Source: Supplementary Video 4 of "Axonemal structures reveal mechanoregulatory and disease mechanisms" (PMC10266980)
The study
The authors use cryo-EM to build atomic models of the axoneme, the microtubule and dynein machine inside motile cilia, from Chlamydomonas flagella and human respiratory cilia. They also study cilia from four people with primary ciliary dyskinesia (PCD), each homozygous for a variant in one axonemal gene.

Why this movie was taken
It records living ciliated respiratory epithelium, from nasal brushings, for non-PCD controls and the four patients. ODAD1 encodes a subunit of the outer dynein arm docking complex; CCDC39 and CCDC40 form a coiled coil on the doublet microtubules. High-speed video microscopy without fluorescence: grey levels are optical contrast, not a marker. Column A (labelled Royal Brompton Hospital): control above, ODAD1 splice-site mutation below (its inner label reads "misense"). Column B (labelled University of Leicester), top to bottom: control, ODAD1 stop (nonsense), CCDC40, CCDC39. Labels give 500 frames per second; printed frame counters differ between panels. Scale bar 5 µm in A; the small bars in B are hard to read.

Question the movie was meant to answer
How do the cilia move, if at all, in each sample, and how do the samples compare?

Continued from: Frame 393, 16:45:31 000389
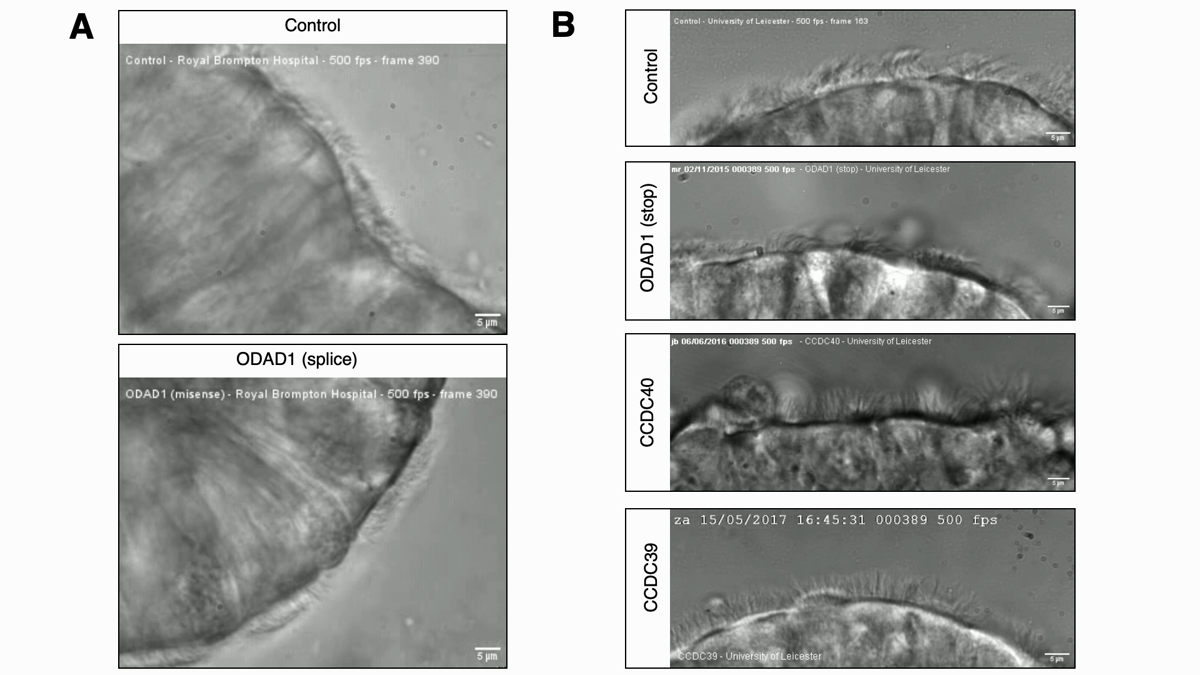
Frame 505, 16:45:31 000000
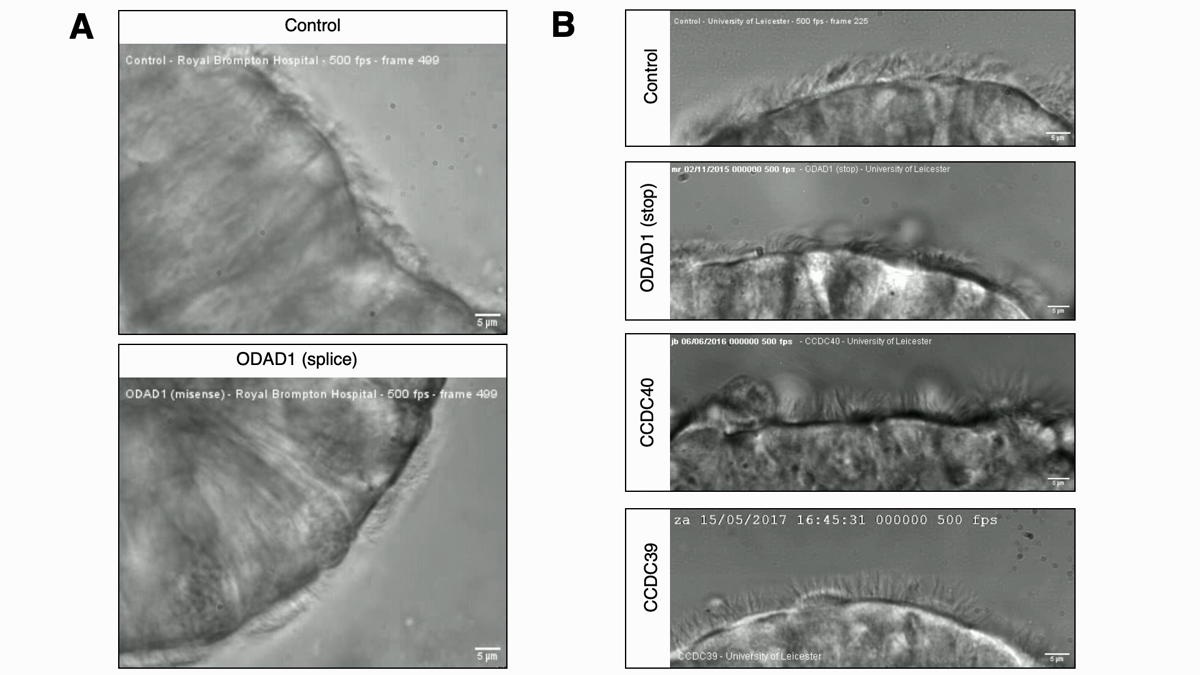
The Royal Brompton control cilia complete two more bend cycles, so their dyneins sustain the rhythm for the full second of recording. The thick, curled fringe in the dip disperses and re-forms near frames 439 and 499, about 110–120 ms apart (roughly 9 Hz). In the last 28 ms, the most prominent raised cilia shift from mid-slope to the dip, a possible metachronal wave, although single cilia cannot be followed. The rod is carried on in the same direction and leaves the view, as expected of a passive particle in a continuing flow.

The Leicester control completes its replay when its counter reaches 225, then appears frozen; its clip is being held, so this is not ciliary arrest.

The ODAD1-stop, CCDC40 and CCDC39 clips return to their first images in the last frame. The ODAD1-stop jump is mainly a small shift of the whole tissue, and its cilia have kept their shape relative to the cells for about a second; ODAD1-splice cilia likewise show no stroke. CCDC40 and CCDC39 cilia keep swinging at scattered tips until the restart. Absent outer-arm docking therefore leaves built but essentially immotile cilia here, whereas loss of the ruler leaves upright cilia with weak, uncoordinated, low-amplitude bending. The basis of the difference in posture remains a guess.

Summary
Motile airway cilia turn ATP-driven dynein sliding into bending, because doublets are anchored and linked. ODAD1 helps dock the outer dynein arms; from other work, the CCDC39–CCDC40 ruler places the inner arms, spokes and linkers. All six samples carry built cilia, so the contrast lies mainly in motility.

The Royal Brompton control bends throughout its roughly 1 s clip, with a cycle of about 50 frames or 100 ms (9–10 Hz). Its beating carries suspended particles along the epithelium at about 40–50 µm/s and rocks the tissue itself by up to about a micrometre. The Leicester control also bends, less regularly, near 8 Hz; its clip lasts about 227 frames (0.45 s), then replays exactly and is finally held.

ODAD1-stop cilia lean or curve over the surface and move only as much as the cells beneath them. ODAD1-splice cilia also hold a leaning posture without a stroke. CCDC40 and CCDC39 cilia stand mostly upright, but scattered shafts bend and return above motionless cell bodies, by about 2–4 µm at the most active tips and much less elsewhere.

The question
Largely answered for these fields. Control cilia sweep with large, coordinated bends. CCDC40 and CCDC39 cilia keep a stiff, uncoordinated, low-amplitude motion: local speeds in their ciliary layer are roughly a sixth of the control's, and one CCDC39 group repeats about every 40–50 frames, near the control rate. This agrees with other reports of stiff beating with reduced amplitude in CCDC39 and CCDC40 patients [PMC11274998]. ODAD1-stop is essentially immotile. ODAD1-splice shows no stroke, but its faint, compressed fringe could hide movement below about half a micrometre.

The approximate order is therefore control, then CCDC40 and CCDC39, then the two ODAD1 samples. CCDC40 and CCDC39 cannot be ranked firmly against each other, because few cilia are resolved and one short field per person cannot show how typical each is.

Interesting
Resting posture and residual motion differ together: ODAD1 cilia lean and are still, CCDC39 and CCDC40 cilia stand up and flicker. Outer arms that remain may bend an axoneme lacking its ruler, but without regular inner arms and linkers the bend stays small. Confidence is moderate for the difference, low for the cause; viewing angle or mucus could affect posture. Test: measure tip amplitude and angle blind across many patients, with and without dynein inhibition.

Both ODAD1 alleles look alike, although some other splice alleles keep partial function and some beating [PMC8835943; PMC10651219]. This one may leave little functional docking complex. Confidence is low to moderate. Test: transcript sequencing, ODAD1 and outer-arm immunostaining, and rescue with normal ODAD1.

Particles of different size near the Royal Brompton control all move toward the dip, and the rod speeds up and slows at about 10 Hz, the beat rate. Particles at different distances surge at different moments, and bodies just above the cilia mostly oscillate. Beat-driven, pulsed flow is the best explanation, with moderate confidence. Test: track inert beads alongside ciliary phase at several heights, comparing controls with mutants.

